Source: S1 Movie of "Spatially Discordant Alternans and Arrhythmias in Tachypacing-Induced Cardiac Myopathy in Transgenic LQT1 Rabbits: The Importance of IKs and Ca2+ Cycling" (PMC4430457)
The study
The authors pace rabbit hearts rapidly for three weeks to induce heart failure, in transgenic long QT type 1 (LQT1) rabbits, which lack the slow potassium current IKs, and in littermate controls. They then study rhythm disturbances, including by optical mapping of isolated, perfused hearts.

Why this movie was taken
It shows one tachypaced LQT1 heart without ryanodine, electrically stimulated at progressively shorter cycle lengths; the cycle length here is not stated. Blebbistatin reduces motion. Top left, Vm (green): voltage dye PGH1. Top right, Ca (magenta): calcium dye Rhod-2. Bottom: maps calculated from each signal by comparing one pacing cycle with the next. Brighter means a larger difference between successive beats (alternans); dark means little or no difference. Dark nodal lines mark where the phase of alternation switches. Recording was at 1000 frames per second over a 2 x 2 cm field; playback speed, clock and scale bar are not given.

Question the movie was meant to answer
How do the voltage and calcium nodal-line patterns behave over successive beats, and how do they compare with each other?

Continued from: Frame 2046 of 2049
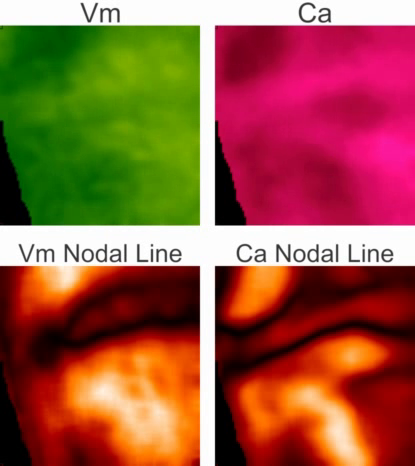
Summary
Each paced action potential triggers calcium release through L-type channels and ryanodine receptors. SERCA and sodium-calcium exchange then clear the calcium, and calcium feeds back on voltage. About 13 beats pass, roughly 160 frames apart. Release alternates large and small throughout, and neighbouring regions alternate in opposite phase: the central islands release weakly at frame 81, strongly at about 234 and weakly at about 410.

From frame 1 to about 836 both patterns reorganize. Voltage alternans breaks up (361) and consolidates beneath an arch, while a curved calcium loop opens into a V (361) and flattens into an arch. Muscle changes phase as the lines pass: lower-central release peaks with the lower far muscle at first, but with the central islands after about frame 700. The main boundaries then largely hold while local amplitudes change, although the calcium arch's near-edge limb straightens as near-edge muscle changes phase (about 960 to 1600), and additional upper-far bands emerge late (1751–1806). Every other wavefront crosses the centre smoothly (841, 1166, 1486, 1806); the others reach the far-central muscle about 14 frames later through a notch (1001, 1326, 1646, 1966). That muscle rests for roughly 50 frames before the delayed beats and 65 before the smooth ones, so incomplete sodium-channel recovery probably slows conduction. Repolarization order also flips across the arch (about 1106 versus 1281). Lacking IKs, this muscle must repolarize through other currents, but the movie has no control heart to show what that loss contributes.

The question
The movie answers this partly. Both nodal patterns change over successive beats, most during roughly the first five (frames 1, 466, 836). Afterwards the main lines move little (1166, 1646, 2046). Voltage and calcium begin with unrelated patterns and converge on a shared arch by about frame 650 to 800, across which action potential duration and calcium release both reverse. They never match fully: calcium keeps smaller islands and a lower line separating opposite phases (1001, 1106), while voltage alternates in the same phase on both sides of that line. Calcium is therefore the more intricate pattern. This fits other rabbit hearts, where calcium nodal lines are sharper than voltage ones (PMC5655020). The maps show magnitude without sign, the cycle length is not stated and only one heart is shown, so dark lines need beat-by-beat confirmation. The arch and the lower calcium line pass that test; the late upper-far line shows diverging release only on the final beat.

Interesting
In the lower far muscle, large release goes with short action potentials: about 80–100 frames, against about 108–121 on weak-release beats. Elsewhere beneath the arch, large release goes with long ones. The two alternans signals there also tend to wax and wane inversely. Coupled neighbours may impose voltage phase while local store load sets calcium phase. Alternatively, calcium may shorten the action potential by inactivating L-type current, a negative coupling proposed in other rabbit hearts (PMC6933003). I am confident of the mismatch, but only moderately of the cause. Direct imaging of store calcium, and blocking the exchanger or L-type current in turn, would help separate these.

Conduction delay appears to switch sides of the arch: the upper far corner lags at frames 1166 and 1806, and the notch below on the beats between. Each delay may shorten diastolic rest and sustain discordance. The notch rhythm is well supported, but the upper delay is clear on only two beats. Pacing from another site and partial sodium-channel block would test this.

The upper-corner calcium boundary moves a few millimetres until about frame 600, then drifts only about a millimetre more while alternans inside it grows to the end. Boundary position and alternans strength may thus be set separately, perhaps with tissue structure anchoring the line. The pattern is clear; anchoring is a guess. Repeated pacing runs followed by fibrosis and connexin staining would test it.

